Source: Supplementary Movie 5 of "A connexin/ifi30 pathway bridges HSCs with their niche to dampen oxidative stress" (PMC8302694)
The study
The authors ask how blood stem and progenitor cells and the surrounding cells of their embryonic niche deal with reactive oxygen species. In some experiments they block connexin channels (gap junctions) with the drug heptanol. Because connexins work in many tissues, they also filmed the heart and the blood circulation with and without the drug.

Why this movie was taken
It is the no-drug reference for the heart films. It shows the heart region of a living, non-treated myl7:DsRed embryo at 48 hours post fertilization; DsRed (red) marks the myocardium, the heart muscle. Two panels side by side: on the left what appears to be a transmitted-light view, on the right red fluorescence on a dark background. The right panel is completely black in the last usable frame; the reason is not stated. The file has 146 frames, about 112 distinct. No clock or scale bar is visible in the frames supplied, and frame interval and scale are not stated. The movie was numbered differently in an earlier review version; the identification follows the later list, the text and the file order.

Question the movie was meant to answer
What does the heart do over time in an embryo that received no drug?

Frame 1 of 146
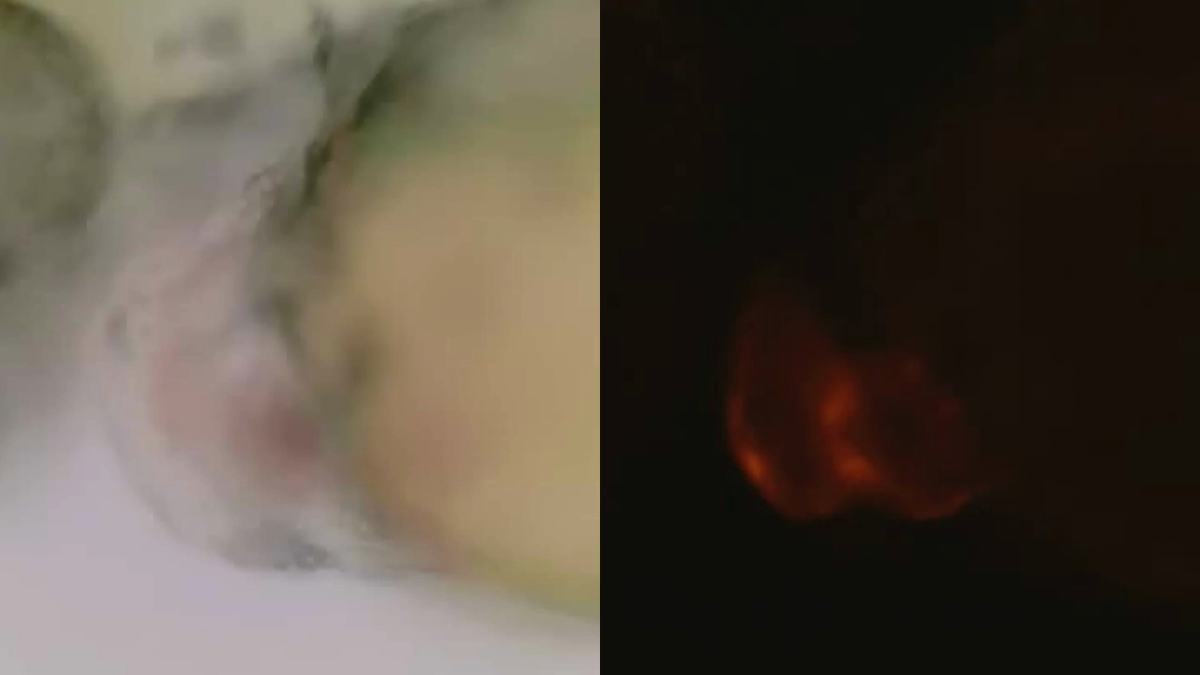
The heart of this two-day-old embryo is a looped, two-chambered pump lying between the head, marked by the eye, and the yolk. DsRed under the myl7 promoter reports cardiomyocytes, so it outlines the muscle walls while the blood-filled lumens stay dim. The chamber toward the head is probably the ventricle and the one against the yolk the atrium, which receives venous blood at this stage. The strongest signal between them fits the atrioventricular junction, where adjoining walls overlap or are seen edge-on.

In zebrafish generally, pacemaker cells at the atrial inflow start each beat. Current spreads between cardiomyocytes, largely through connexin gap junctions, and slows at the atrioventricular canal, so the atrium empties before the ventricle contracts. Heptanol could disturb that coupling; this untreated embryo shows what the heart does without it.

Here both chambers are open: the muscle surrounds two distinct lumens, and transmitted light shows a reddish tint across the heart, deepest near the junction and atrium, consistent with pooled red cells. The ventricle seems fairly expanded, perhaps filling, but a single frame cannot establish the phase or even that the heart is beating. Later changes in wall position will have to show that.

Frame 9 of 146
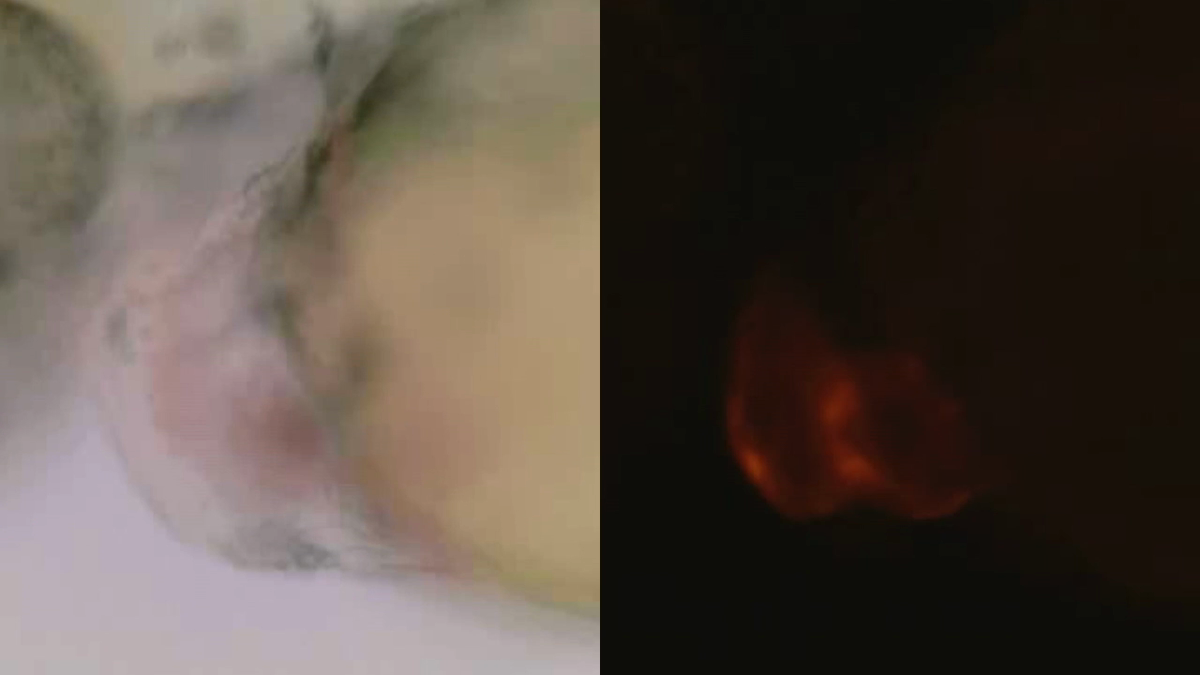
The heart did not visibly contract or fill over this interval, but this stillness is not cardiac. The DsRed-marked walls of both chambers and the strong signal between them are the same from frame to frame, as near-copies of one picture would be, so one moment is being held: a full ventricle beside a smaller, still open atrium. The heptanol-treated heart films of this study open with the same nine-frame hold, so neither a pause between beats nor an arrest is needed to explain it. The blood tint also stays where it was, deepest near the junction and atrium. Its slightly clearer, pinker look comes with a change across the whole transmitted-light view, so it is not evidence of blood entering the heart.

Two-day zebrafish hearts usually beat a little under two times per second (about 1.7 Hz in PMC2773122), so a beating heart should change shape as soon as new pictures appear. The hold itself says nothing yet about rhythm or atrioventricular coupling. A beat would show as the atrial wall moving inward, followed by the ventricular wall.

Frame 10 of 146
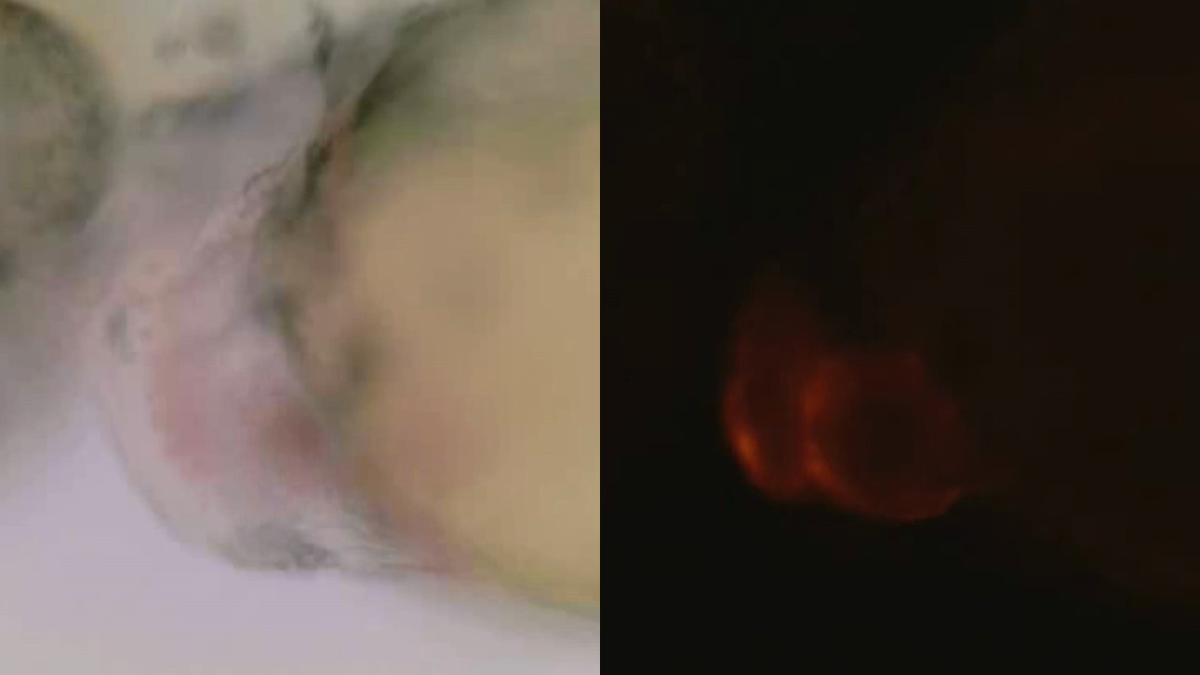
The heart is beating: the ventricle has contracted while the atrium has filled. The DsRed-marked ventricle is narrower by about a quarter and its lower end has drawn up, mainly because the wall it shares with the junction has moved headward; its outer wall barely moves. The atrium has expanded into a rounder ring around a wider lumen. A shortening ventricle probably pulls the atrioventricular canal toward itself, helping the relaxed atrium take in venous blood. The junction signal is thinner and dimmer, as expected if atrial muscle is being stretched, since DsRed content cannot change this fast.

In transmitted light, red cells shift the other way: their tint deepens in the ventricle and weakens beside the atrium, as in a ventricle that has just been filled. Blood is therefore moving between the chambers, but it does not match the walls beside it, so the two panels are probably not synchronised.

The smaller atrium beside a full ventricle held until now fits the end of atrial emptying. This alternation suggests working atrioventricular conduction, but one step cannot give rate or delay.

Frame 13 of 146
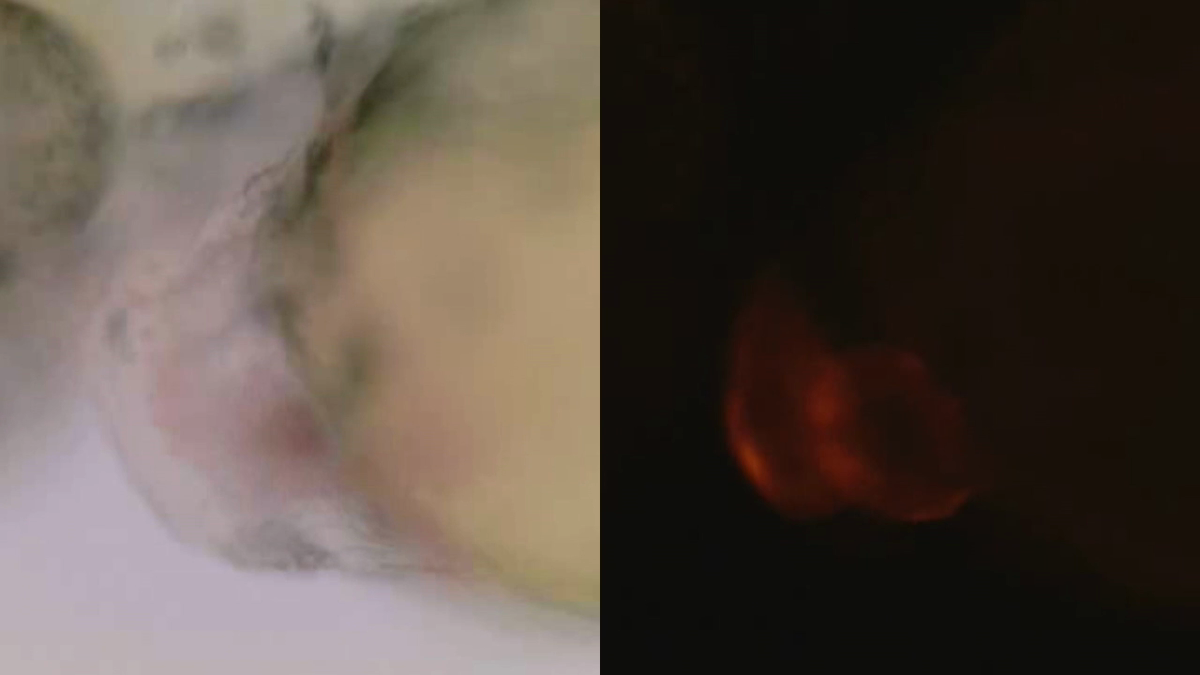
The ventricle has relaxed and begun to refill while the atrium is still well filled. The DsRed-marked ventricle broadens and its lower end drops as the shared wall moves back toward the yolk, covering a little over half the distance it had travelled in contraction. The atrium gives up space only on that side; its upper wall does not come down, so atrial contraction is not visible. Early filling is probably driven by the relaxing ventricle and the recoil of the stretched canal; embryonic zebrafish hearts show such a suction phase before the atrium contracts (PMC2773122). The junction signal is thick again, in two patches that could flank the canal, though its opening is not resolved.

The red cells do the opposite: tint leaves the ventricle and deepens beside the atrium, as after ejection. This second mismatch between blood and walls again suggests that the panels are not synchronised.

A new picture of the heart appears only about every third frame, so the sampling is too coarse to give conduction delay or rate. The return toward the first configuration does strengthen the case for alternating chambers.

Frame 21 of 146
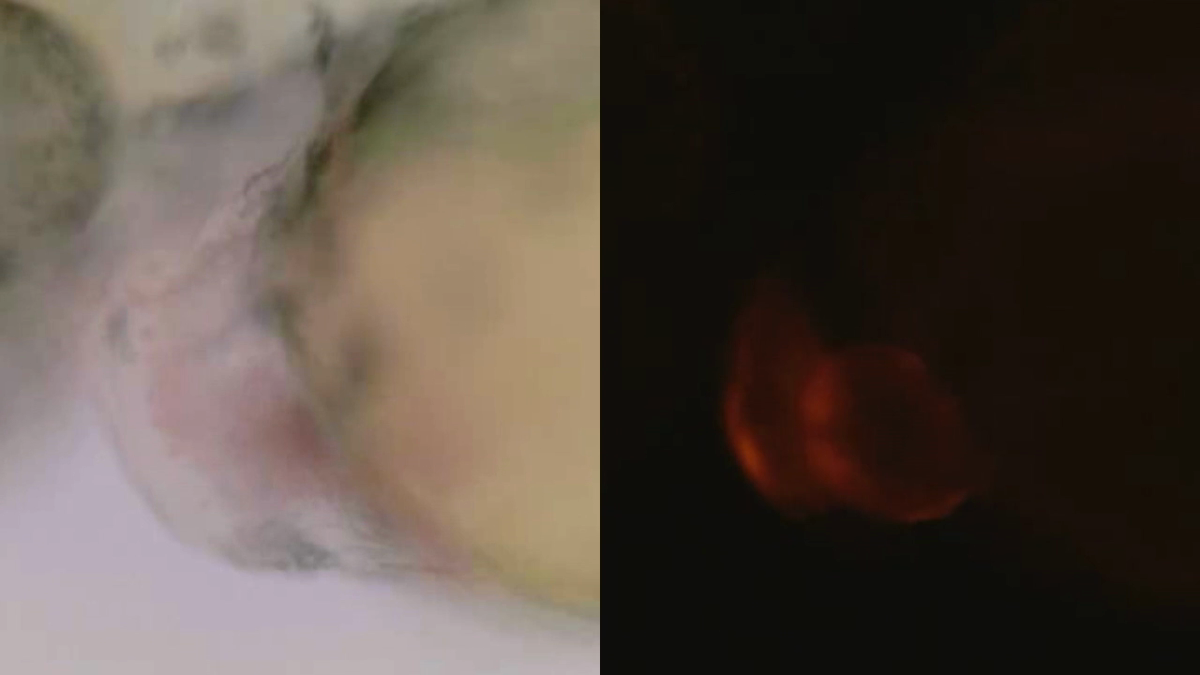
The ventricle narrows again while the atrium stays relaxed and takes in more blood. The dim atrial lumen widens first, as its DsRed-marked wall thins into a rounder ring whose outer edge barely moves. The shared wall then shifts headward, about a third of the travel seen at frame 10, and narrows the ventricle from the junction side.

The atrial wall has not visibly drawn inward since frame 10, so the emptying expected before this ventricular contraction was not caught. The contracting ventricle is probably drawing the canal toward itself again and helping pull venous blood into the slack atrium. The junction signal is less thick but still has two patches, so the ventricle is probably short of the narrowing seen at frame 10. The blood tint near the atrium looks a little broader, which is compatible with filling but weak evidence.

The change comes in small steps separated by repeated frames, so these phases could come from one beat or several, and rate and conduction delay remain unknown.

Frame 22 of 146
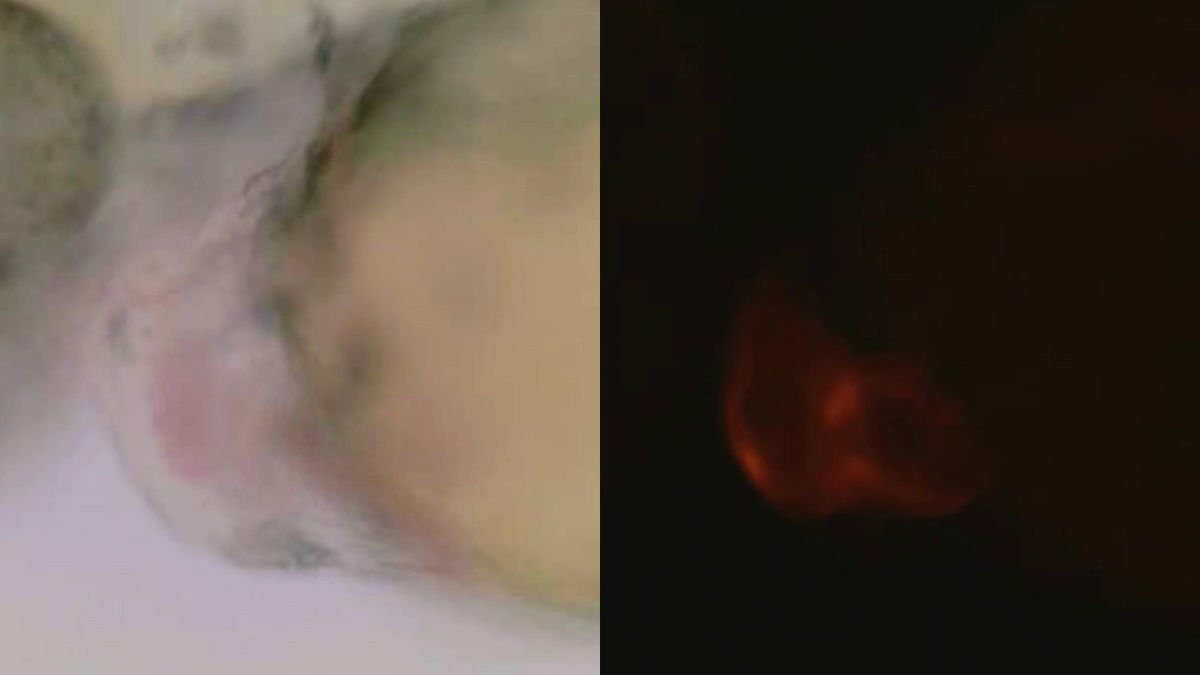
The atrium has now emptied into the ventricle, and for the first time the blood itself appears to follow the muscle. The DsRed-marked atrial ring shrinks as its upper wall drops and its lumen narrows. The shared wall moves back toward the yolk and the ventricle widens, while its outer wall stays almost still. In the same step, the red-cell tint fades beside the atrium and becomes a compact patch within the ventricle. That agreement supports forward transfer through the atrioventricular canal and modifies my earlier view that the tint did not follow the walls, although exact synchrony of the panels is still unproven.

The junction signal is now two separate patches with a dimmer gap between them. They probably mark muscle on either side of the canal, though no valve or opening is resolved.

The gradual change before this was followed by a jump to a filled ventricle, so the rest of ventricular contraction and the onset of atrial contraction were probably missed. Conduction delay still cannot be measured.

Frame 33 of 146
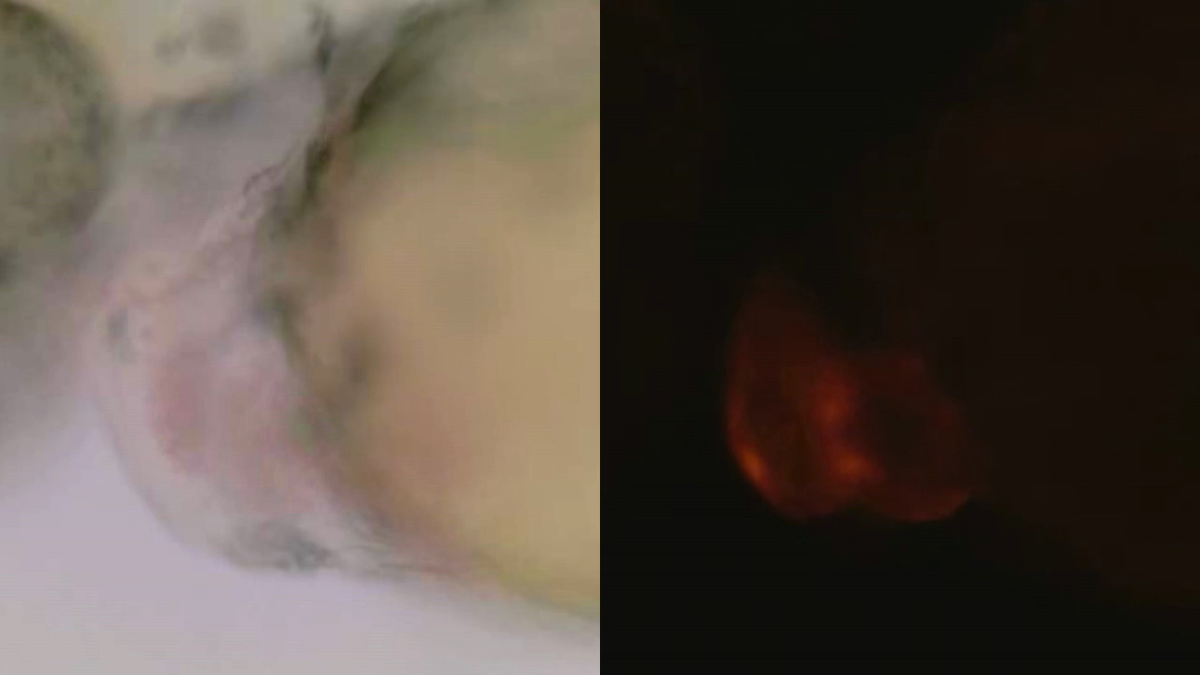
The atrium relaxes and slowly refills beside a ventricle that stays full. The DsRed-marked atrial ring rounds up step by step, its upper wall lifting back toward the height it had before frame 22 and its dim lumen widening. The ventricle keeps nearly all its width. Only at the end does the upper part of the shared wall shift slightly headward, a small fraction of the travel seen at frame 10, so ventricular contraction has at most just begun.

The compact red-cell patch in the ventricle pales and breaks up, but tint beside the atrium stays low and does not return. Venous inflow is therefore not visible in the blood, although the rounding atrial wall implies it. Loss from the ventricle could be outflow or dispersal, and backflow cannot be dismissed: in two-day zebrafish, before valves form, blood runs backward through the canal for about a third of each cycle (PMC2773122).

The upper junction patch becomes diffuse as the lower one strengthens, probably because the walls tilt and overlap differently. Atrial refilling after atrial emptying fits regular chamber coordination without drug, though rate remains unknown.

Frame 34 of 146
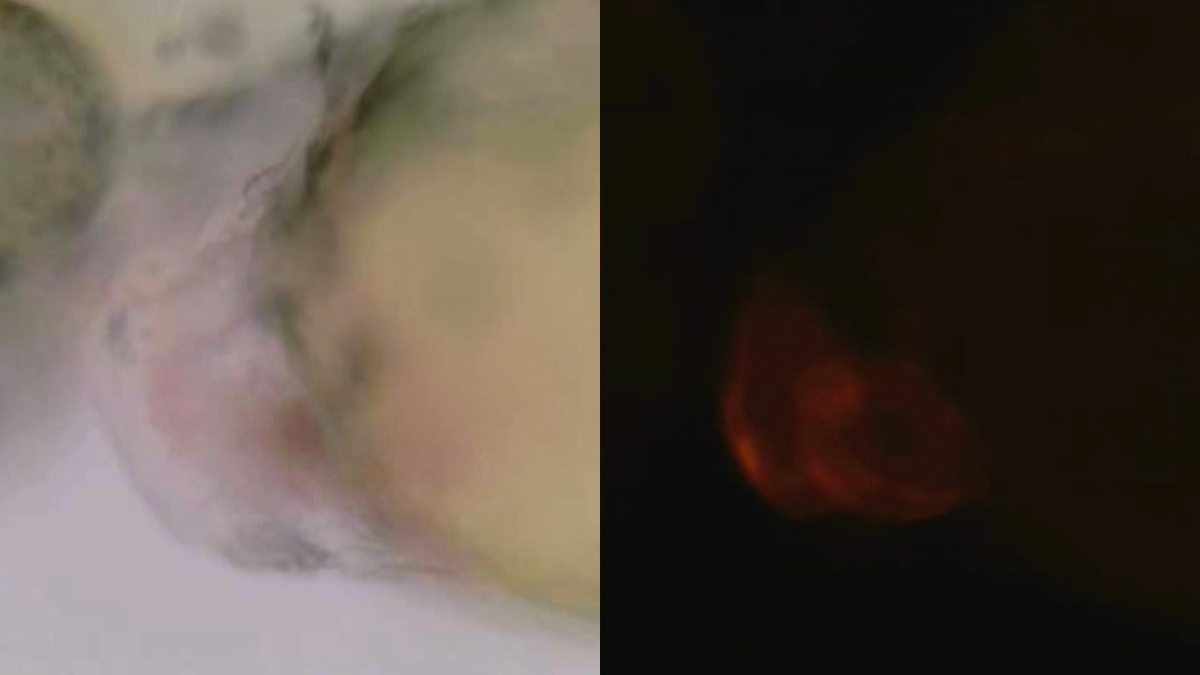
The atrium contracts, and the ventricle is beginning to narrow before the atrium has relaxed. The DsRed-marked atrium flattens: its upper wall drops again, much as at frame 22, and its wall looks thicker around a lumen that is no larger than before. At the same time the lower part of the shared wall swings headward, narrowing the ventricle from the junction side, while the upper part hardly shifts. The ventricle's outer wall hardly moves, so the junction again does most of the travelling. This fits the handover from atrial to ventricular contraction, with the ventricle only part of the way to the narrowing seen at frame 10.

The red cells are in another part of the cycle: the ventricular tint pales, while a compact, darker patch forms beside the atrium against the yolk, as expected after ejection and venous return. A drawn-in atrium should not be gaining blood, so this again suggests unsynchronised panels.

Both junction patches dim and the upper one broadens. The canal was probably moving while the picture was taken, or its muscle had tilted, since DsRed cannot be lost this fast.

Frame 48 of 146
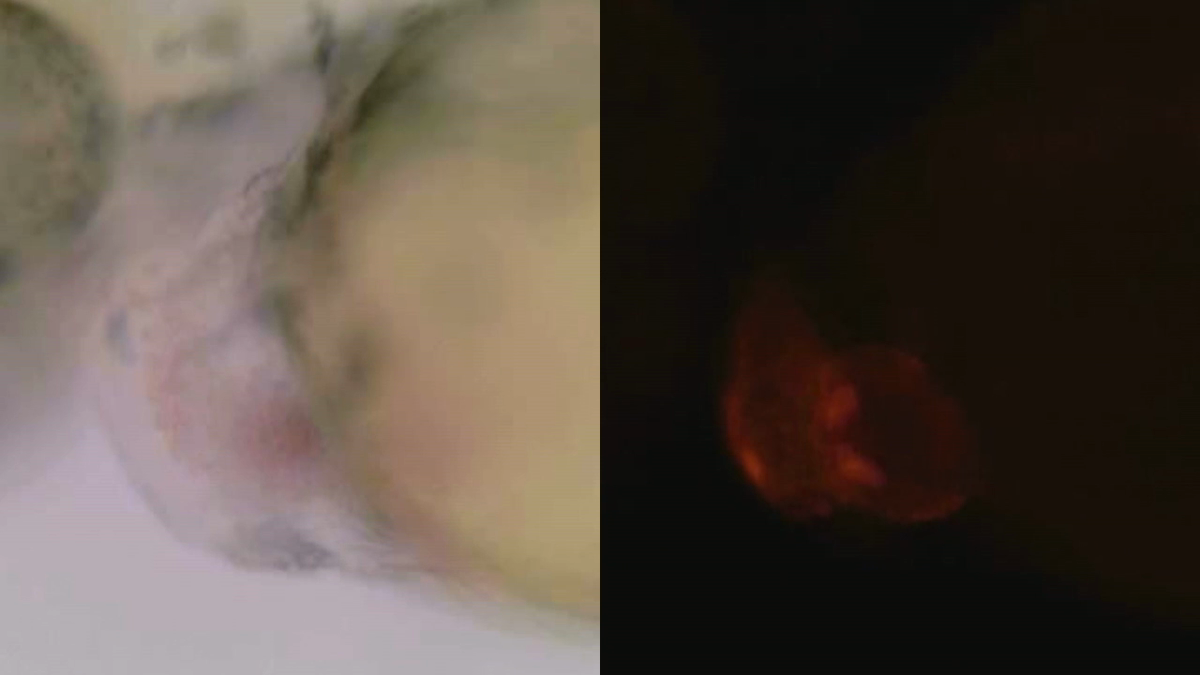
The ventricle completes its contraction and then refills, while the atrium expands beside it, so by the end both chambers are open. After holding its earlier shape, the atrium first rounds up, its upper wall lifting, while the DsRed-marked ventricle narrows a little more and its lower end rises. Ventricular shortening thus follows the atrial contraction seen at frame 34, the order expected when excitation passes from atrium to ventricle. The shared wall then swings yolkward, widening the ventricle, and the atrium's upper wall thins into a smooth dome over a larger lumen. Venous return is probably stretching relaxed atrial muscle before its next contraction.

The two junction patches sharpen and separate, angling into the atrium. They probably mark canal muscle on either side of the passage.

The red cells gather compactly in the ventricle midway, then spread there as tint deepens beside the atrium, fitting renewed atrial filling. However, that compact patch coincides with a narrow ventricle, and tint leaves the ventricle as its walls widen. This further mismatch favours unsynchronised panels and weakens the match at frame 22 as evidence of pumping.

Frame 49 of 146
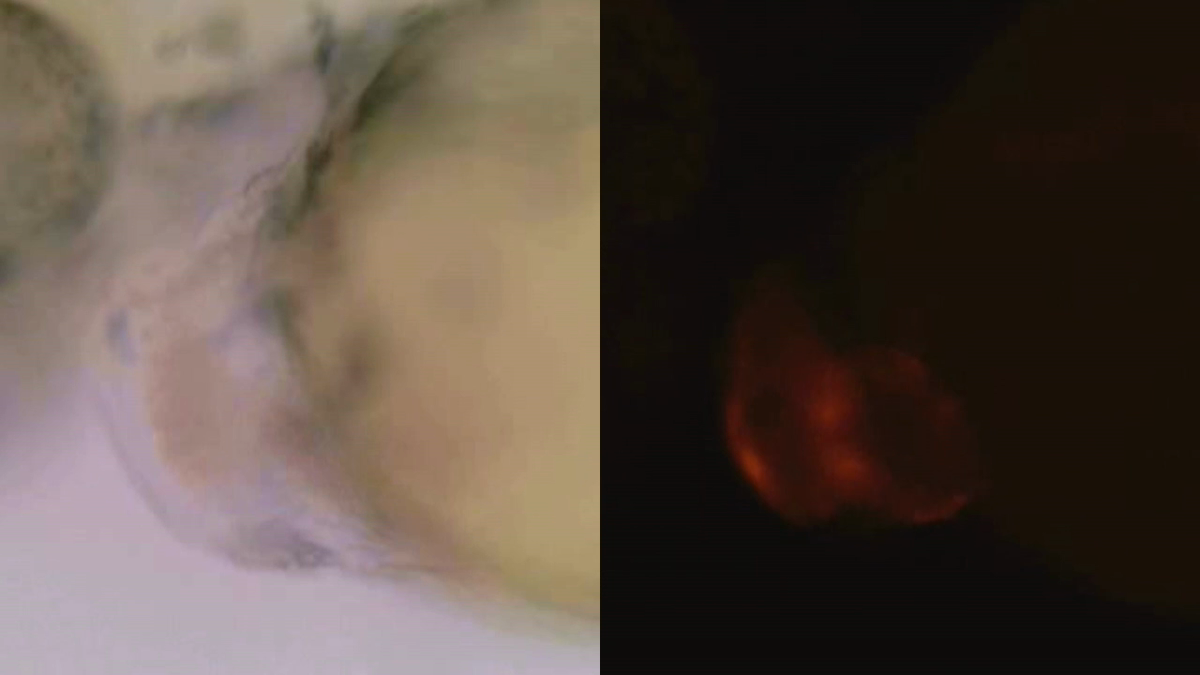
The atrium still looks open and filled, and the ventricle is at most just starting to contract. The DsRed-marked junction shifts slightly headward, about a fifth of the travel of a full contraction, while the dim atrial lumen looks wider toward the yolk. The ventricle's outer wall again stays almost still. Both junction patches turn from sharp and angled into broad and diffuse, which may reflect canal muscle being tilted or caught in motion. A small dim area also appears inside the ventricle; it is probably lumen, since a similar one was visible in the full ventricle at the start.

The red cells tell a different part of the cycle: they now form a compact block in the ventricle, while the patch beside the atrium is nearly gone, as expected just after atrial emptying. An expanded atrium should not look so poor in blood, although yolk may hide some. This mismatch again favours unsynchronised panels, so the match at frame 22 may be coincidental. Each panel alone still supports alternating filling and emptying.

